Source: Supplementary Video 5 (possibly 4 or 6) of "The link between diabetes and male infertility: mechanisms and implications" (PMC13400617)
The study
The authors compare 39 men, with or without diabetes and with normal or abnormal semen parameters. They measure hormones, sperm count, motility and morphology, and markers of apoptosis in sperm.

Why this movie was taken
It is one of a set of six recordings illustrating the semen samples used to check how the men were classified. It shows human spermatozoa in a single panel of phase-contrast microscopy, recorded with OCTAX EyeWare 2.2.2.318. There is no fluorescent marker and colour carries no information. The donor's group, including diabetes status, is not stated for this file. The file has 288 frames; no clock or scale bar is visible in the frames seen, and the frame interval is not given.

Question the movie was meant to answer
What do the spermatozoa (head, midpiece, tail) and the rest of the sample look like, and how do the cells move, if at all?

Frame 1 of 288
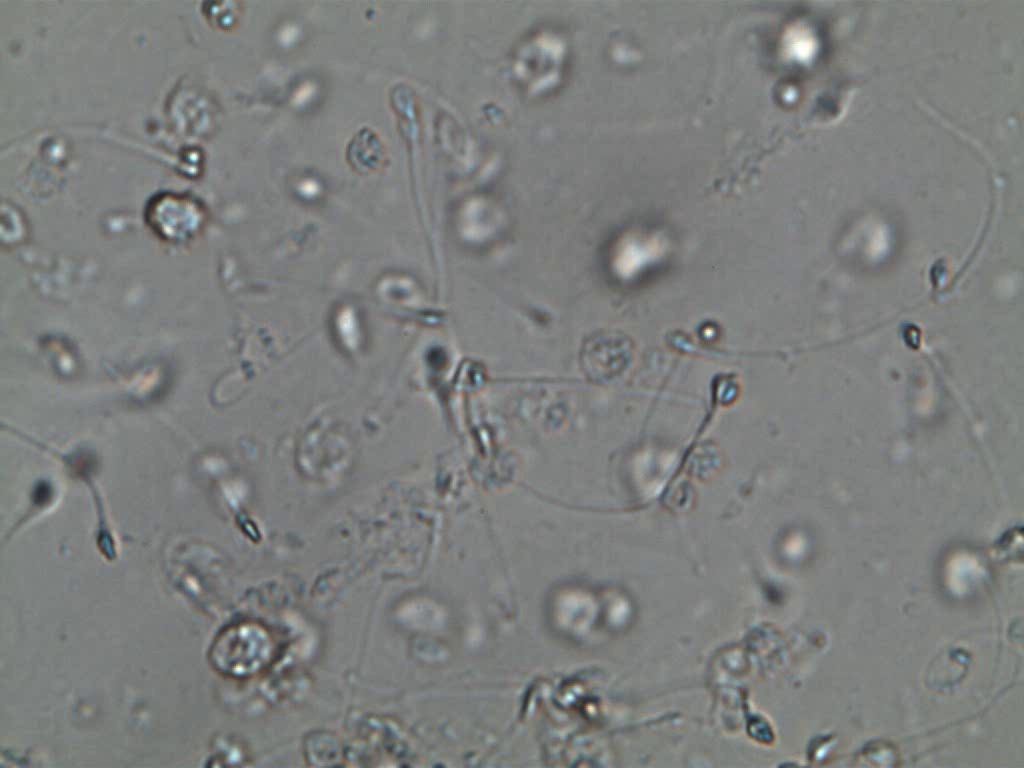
A human spermatozoon is built to carry a haploid genome to the egg: the head holds condensed chromatin under an acrosome, the midpiece packs mitochondria around the start of the axoneme, and dynein motors along the tail slide microtubule doublets to bend it, fuelled by ATP from glycolysis and mitochondrial respiration. The recording tests how well these parts are formed in one donor's semen and whether the tails beat; his diabetes status is not given.

This sample is mixed and crowded with material other than sperm. Spermatozoa with heads and long tails lie among many round, granular cells, clumps of debris and refractile globules. The round cells could be leukocytes or immature germ cells shed from the testis, which phase contrast alone cannot securely separate. Sperm shape varies: one cell near the top has a small oval head followed by a thick, narrower segment, either a broad midpiece or retained cytoplasm. In the close-up, another has a broad head and a thick, dark proximal tail that turns sharply into a thin distal one, with granular bodies at the bend; these may be retained cytoplasm or simply neighbouring cells touching it. Sperm above or below the focal plane cannot be judged for shape. A single frame cannot show whether any tail is beating, so motility and viability remain open.

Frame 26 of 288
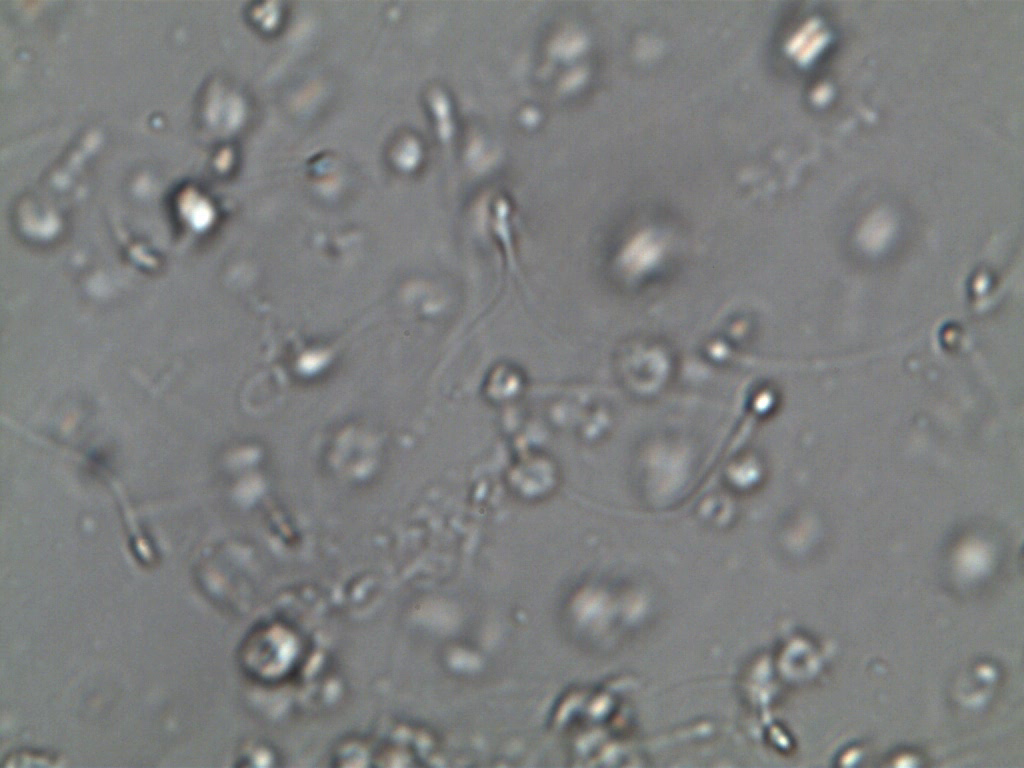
Motility is now settled for part of the sample: some spermatozoa swim, so their axonemes can bend and their dyneins have ATP, while many others stay put. One defocused sperm advances slowly and head-first, about five head lengths past its stationary neighbours toward the thick-necked cell. From about frame 19 two thin lines diverge behind its neck, so it may carry two tails, although one tail caught twice during an exposure could look similar. At least three other heads cross the upper field several times faster and on different headings: one climbs away, one swims the opposite way past the thick-necked cell, and one skims a refractile granular cell. Such mixed directions rule out simple flow. A bright, elongated body that looked like a globule is also a sperm: it turns, moves about three head lengths toward a debris-bound loop, shows its tail, then nearly stalls, perhaps hindered by contact or adhesion.

The broad-headed cell keeps its tail bend, and several others keep their posture, drifting only with the whole field. These cells show no obvious beating, but immotile sperm may still be alive. The final focus shift blurs cell texture, so the round cells' altered look is not a biological change.

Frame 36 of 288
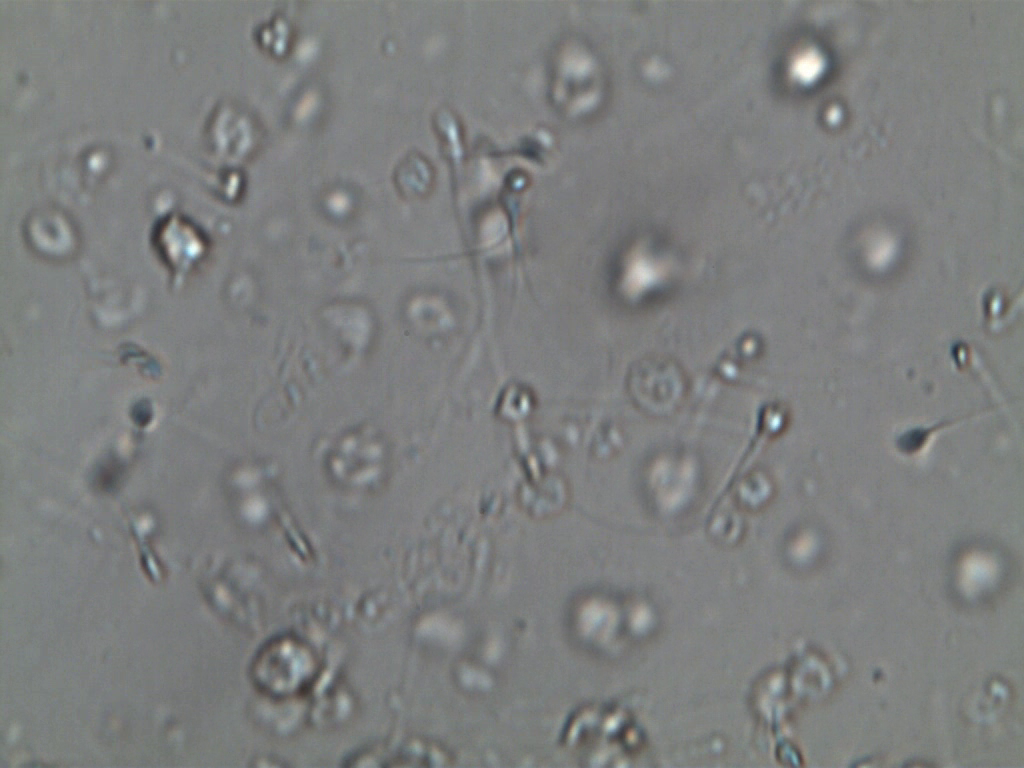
Motility in this sample now splits into three behaviours: fast forward swimming, slow or turning movement, and no visible motion. In one swimmer, tail bending produces strong thrust: it travels six to seven head lengths across the upper field, crosses the outline of a round granular cell and passes the thick-necked sperm, so that cell does not trap it. A second progressive sperm enters from the right with its tail trailing.

In contrast, the slow sperm of the last interval, now beside the thick-necked one, gains only about two head lengths while its head turns. Two thin tails spread from its neck through most of the interval, each with its own curve, whereas the fast swimmer trails one. Exposure doubling is therefore unlikely: this cell probably carries two flagella, or is two sperm joined with one head hidden. Tails beating out of step would give poor thrust. The sperm by the debris loop pivots and shifts about two head lengths, ending clear of the loop, so firm adhesion there is unlikely.

The broad-headed cell and several others still only drift with the field. Because motile cells share their fluid, the medium alone is unlikely to explain this; intrinsic defects, attachment or death remain possible.

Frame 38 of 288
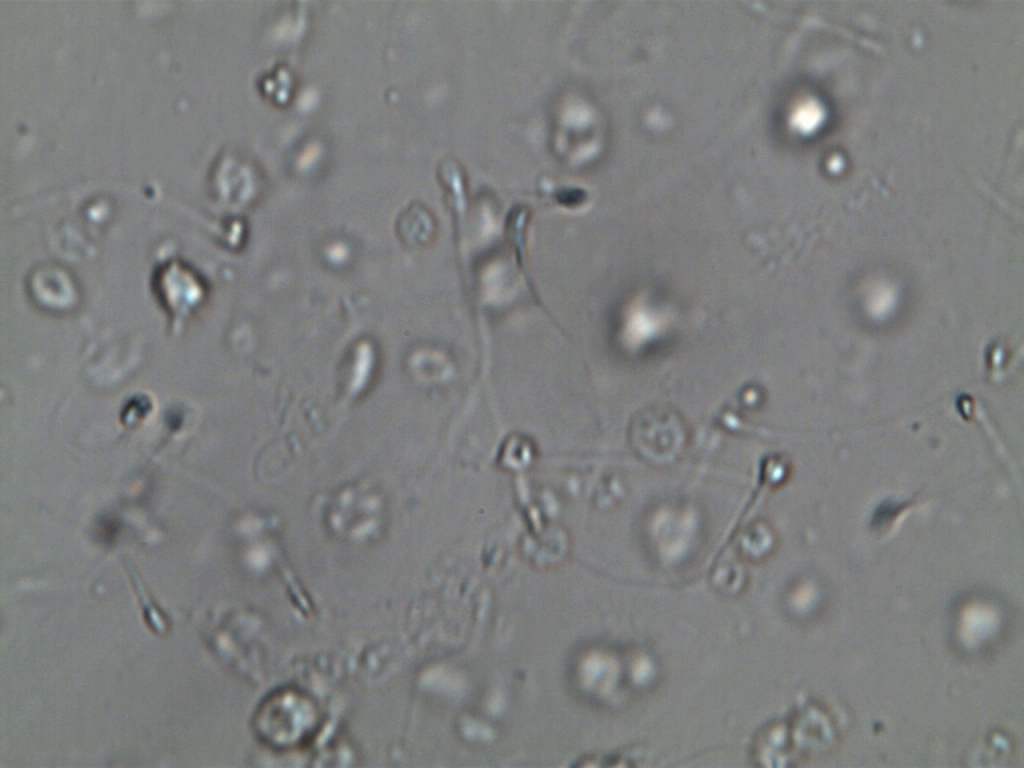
Dynein-driven bending keeps propelling a minority of the spermatozoa, and the short interval adds evidence of head rotation during swimming. The swimmer leaving the thick-necked cell gains roughly a head length over its neighbours, its tail trailing. The one that entered from the right also advances, while its head outline changes from oval to narrow and pointed. This is probably the flat human head turning to show its edge, since sperm often roll as they swim, but tilt could look similar. A third sperm, left of the debris loop, moves head-first past a neighbour whose smeared head had suggested quick movement and which still gains little ground.

The probable two-tailed sperm beside the thick-necked cell turns its head from round to slender with little travel. First the tail on one side is sharp, then the one on the other; what looks like one wide sweep may be two tails moving through focus in turn. The sperm by the loop also changes profile almost in place, so an active tail still does not guarantee progress.

The broad-headed cell and globules shift equally at different depths, pointing to stage movement rather than flow. That cell remains bent and shows no beat.

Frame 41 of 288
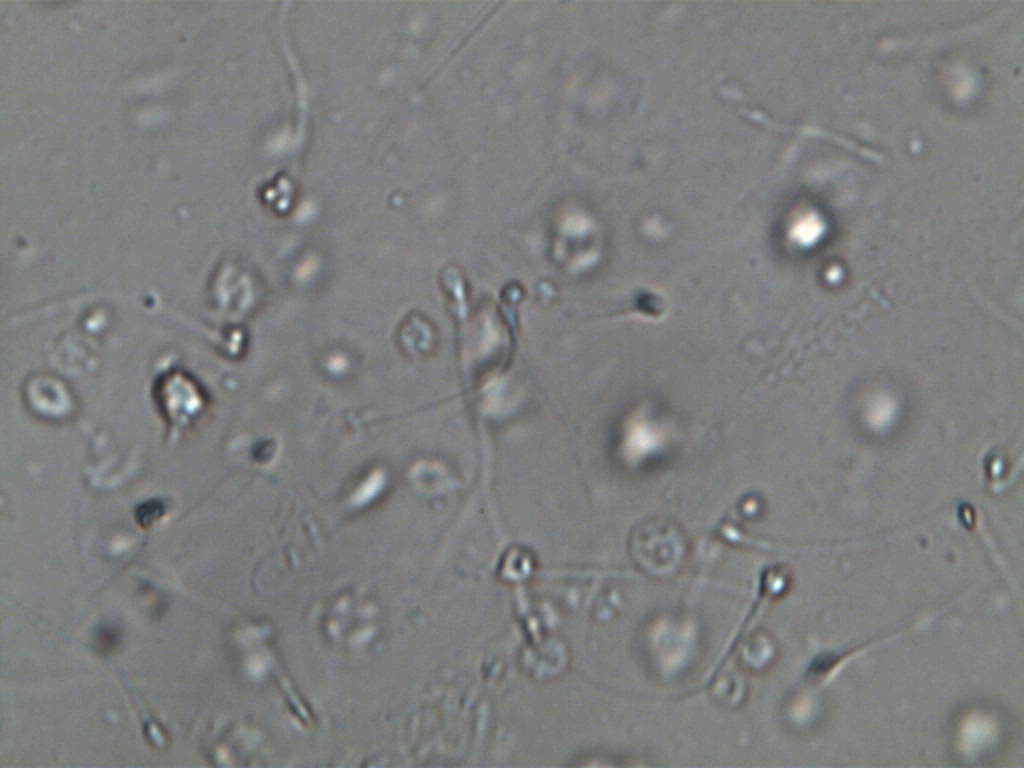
Progressive swimming continues in three spermatozoa, whose tails turn dynein-driven bending into steady thrust. Measured against stationary neighbours, the swimmer leaving the thick-necked cell and the one from the right each gain about two head lengths, and the sperm left of the debris loop gains nearly four. The first swimmer's tail looks doubled only briefly, probably because it beats during one exposure. Its head profile broadens again, which fits rolling or tilt.

The probable two-tailed sperm beside the thick-necked cell again alternates between a slender and a round head as its tails change position. These frames are too sparse to give a true beat frequency. It creeps forward by a little more than one head length, so weak or poorly coordinated thrust explains it better than firm anchoring. The sperm by the loop pivots almost in place, and the one left behind by the faster swimmer reorients with little gain.

The broad-headed cell keeps its bend and shows no beat.

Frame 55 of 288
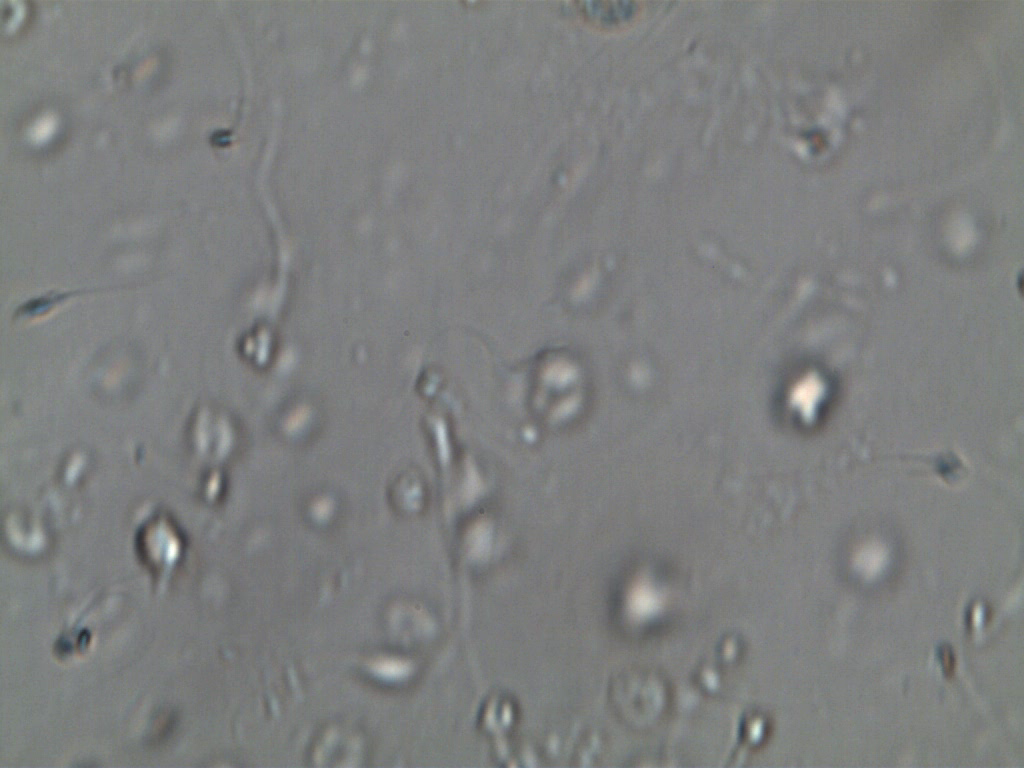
Sustained axonemal bending gives straight, persistent swimming in some spermatozoa. The swimmer leaving the thick-necked cell gains roughly ten head lengths over stationary neighbours at a fairly even pace, its head still alternating between broad and narrow. The one near the debris loop crosses to the thick-necked cell's tip, passes it, and reaches a round granular cell, where it becomes hard to follow. The one that came from the right swims out of view, while another enters tail-trailing.

The probable two-tailed sperm travels about three head lengths on a wandering path and ends roughly one head length beyond the thick-necked cell's head, although the crossing swimmer makes its identity slightly uncertain. Its beat therefore gives slow, wandering thrust and nothing holds it. The loop sperm still mainly pivots, and its neighbour reorients while gaining about two head lengths.

The broad-headed cell keeps its bend until stage movement carries its tail out of view.

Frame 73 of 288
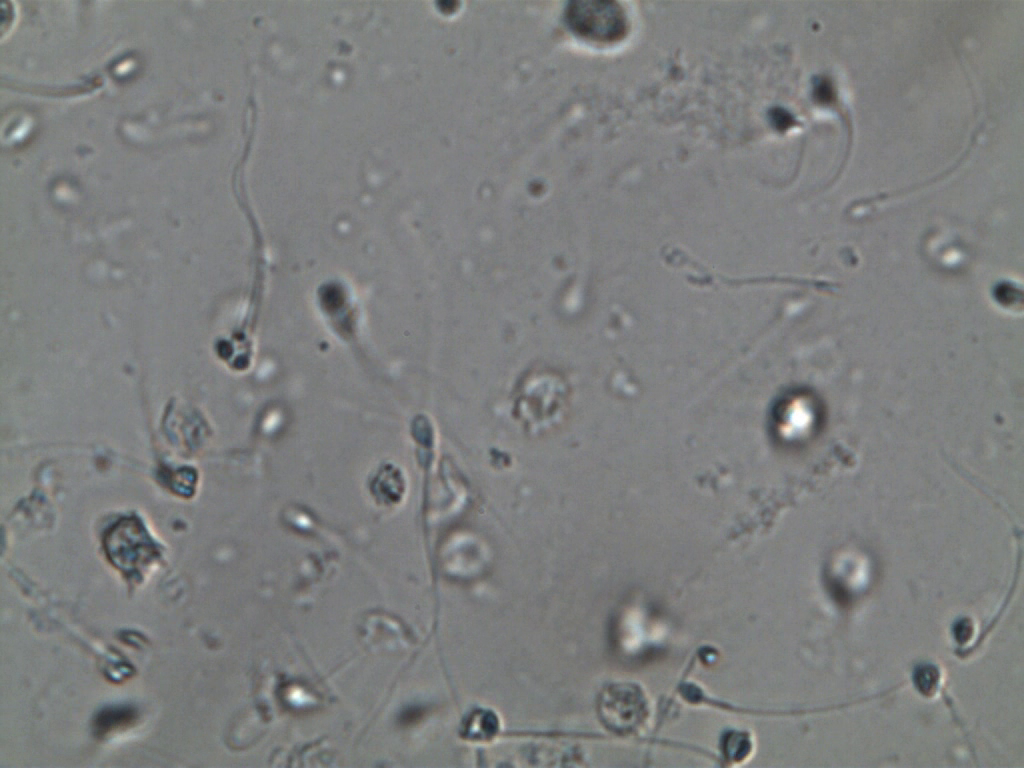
Motile sperm keep swimming, but each tail turns its bending into a different path and speed. The sperm from the upper left weaves for about ten head lengths and reaches the refractile pair beside a granular round cell; overlap cannot be told from contact. A defocused swimmer crosses the lower field faster, while the one at the right leaves. Another curves toward the granular debris and draws alongside a sperm that mainly pivots there, its tail hooked. A more one-sided beat probably underlies such turning. The wandering sperm gains about four head lengths on the thick-necked cell; two fine tails trail from it when focus is good, which supports two flagella rather than a blurred single beat.

Sharper focus shows that the thick-necked cell's tail splits into two lines far behind its head. A second flagellum, or simply a neighbour's tail crossing it, could explain this. Several sperm in the lower field stay still, their tails meeting other heads; this could be agglutination or chance overlap.

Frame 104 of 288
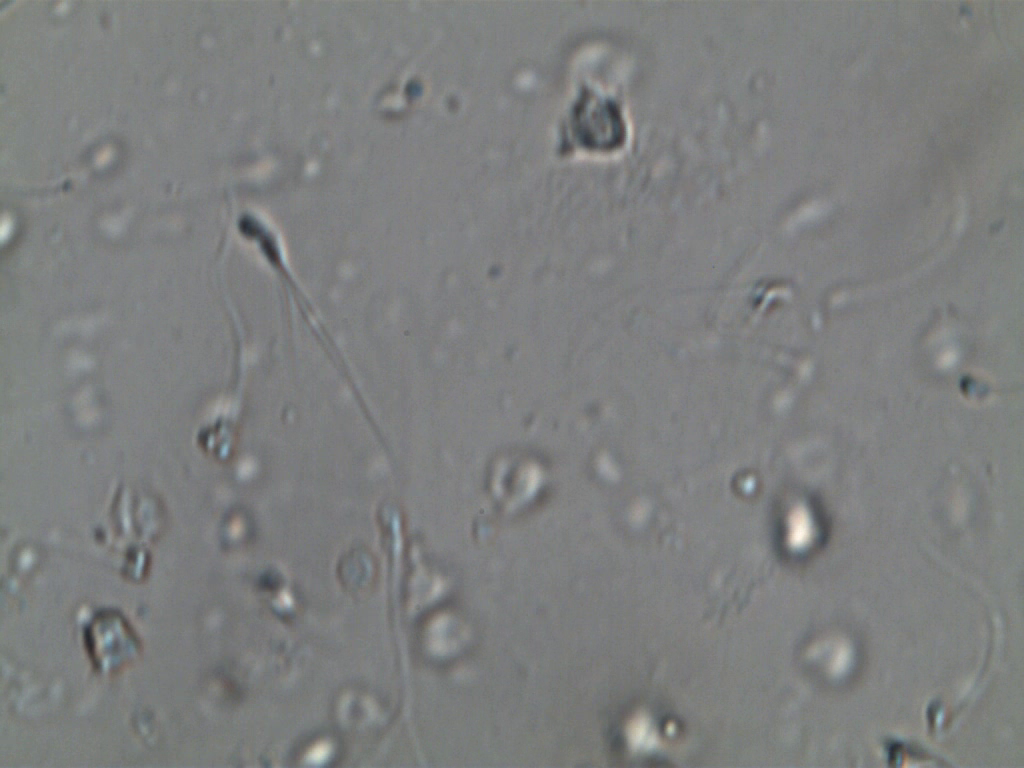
Motile sperm keep generating thrust, but one cell's progress is uneven. The wandering sperm gains about five head lengths on the thick-necked cell, nearly four of them by frame 88, then slows beside the distal tail of a stationary sperm. In focus, its neck carries a broad, V-shaped thickening from which two tails leave on different curves, with a third line at times. One beating tail cannot hold two sharp shapes for so long, so the cell probably has duplicated midpieces and flagella, or hides a second sperm. Poorly matched beats, or drag from the neighbouring tail, could reduce its thrust.

At the granular debris, one of the two sperm is soon gone, swimming up and away. The pivoting one swings its head round to face away and moves about three head lengths clear, so the debris does not trap it, and another sperm swims past it for about nine head lengths in eight frames.

At the lower left, two dark heads pressed together turn and move as one for at least seventeen frames while a single swimmer passes: a two-headed sperm or a bound pair. The lower-field sperm hold their head-tail arrangement, which fits immotility.

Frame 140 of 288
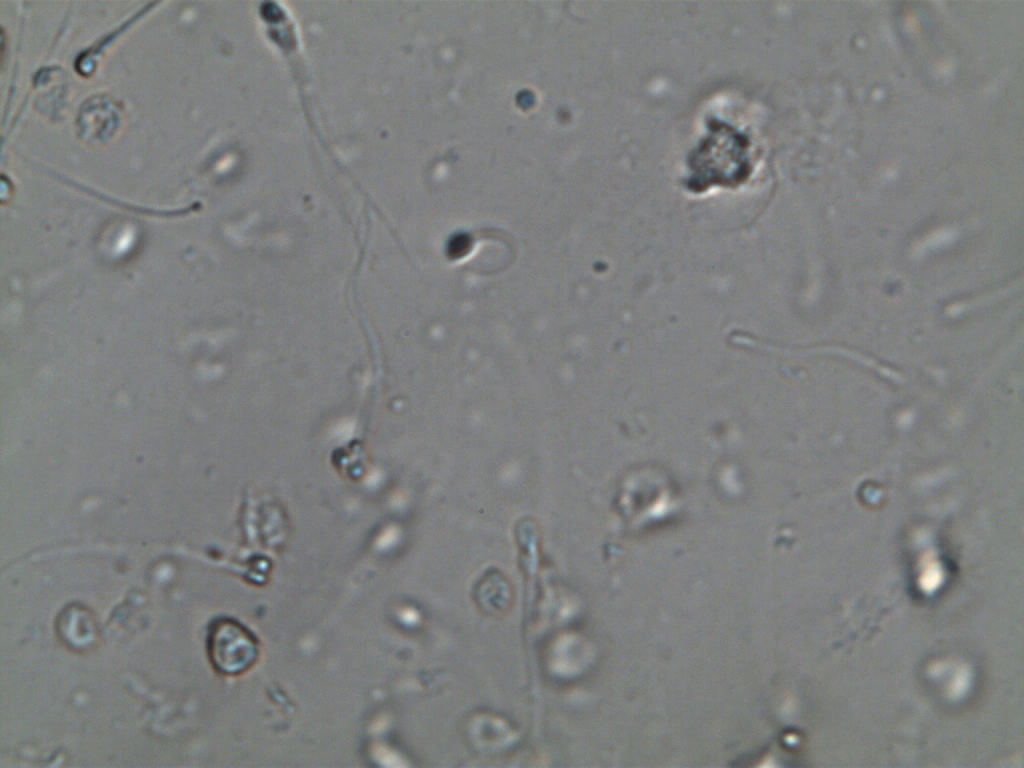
The wandering sperm regains thrust, so its slowdown beside the stationary tail was temporary: it gains little until about frame 110, then clears that tail for a total of roughly seven head lengths. Two tails are plain here: in frames 114–115 one trails nearly straight while the other sweeps out sideways, both sharp and both leaving a V-shaped neck. At least two flagella therefore drive what looks like one head. The neighbour's tail keeps its shape throughout, so the wanderer's own changing beats, or brief drag, explain the uneven pace better than capture does.

Another sperm shows how effective a regular beat can be. It crosses from lower right to upper left in a gently curved path, covering over twenty head lengths at about one per frame, four to five times the wanderer's pace, and passes a round granular cell without slowing.

A third sperm swims up beside the stationary tail, about seven head lengths by frame 117, circles the wanderer's head with its tail hooked tightly round, then wanders some five head lengths away. Overlap hides it briefly, so its identity is probable. A one-sided bend would explain both hook and turn.

Several others hold their posture, including one at left with a very small head end, either a pinhead or a head seen edge-on.

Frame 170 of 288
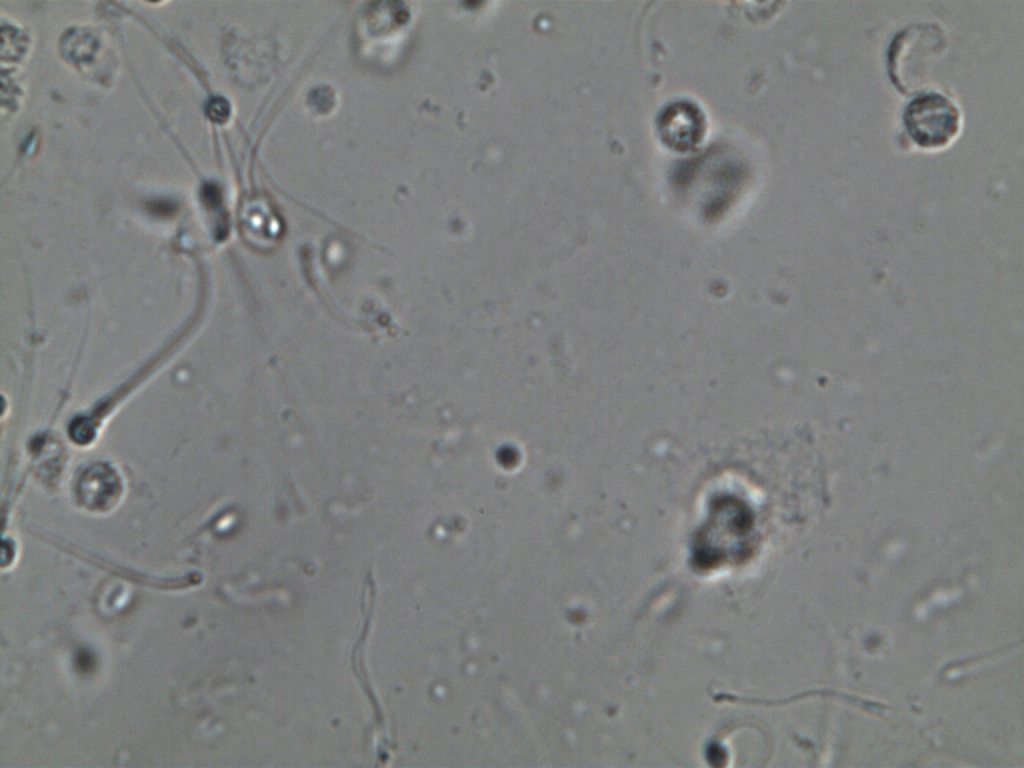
Even with a strongly bent tail, an axoneme can still drive a sperm forward. The hooked sperm travels roughly ten head lengths diagonally past its stationary neighbours while the bend persists, although overlap with a nearly headless-looking tail makes its identity briefly uncertain. Part of the tail probably still beats, whether the hook is structural or an asymmetric bend.

The wandering sperm gains about six head lengths at a fairly even pace and reaches a refractile round cell where several tails converge. Two or three tail lines fan out from its neck, which keeps its V-shaped thickening. From about frame 160 a small-headed sperm emerges there and swims the opposite way, nearly four head lengths, its tail trailing back to the convergence. So that place does not hold every sperm. Others there keep their arrangement, which fits agglutination, trapping or chance overlap of immotile cells.

Stage movement also reveals a large round body with a thick, curved process. It could be a round-headed or immature germ cell, or a leukocyte beside a detached tail. The headless-looking sperm holds its shape; its head may be tiny or missing.

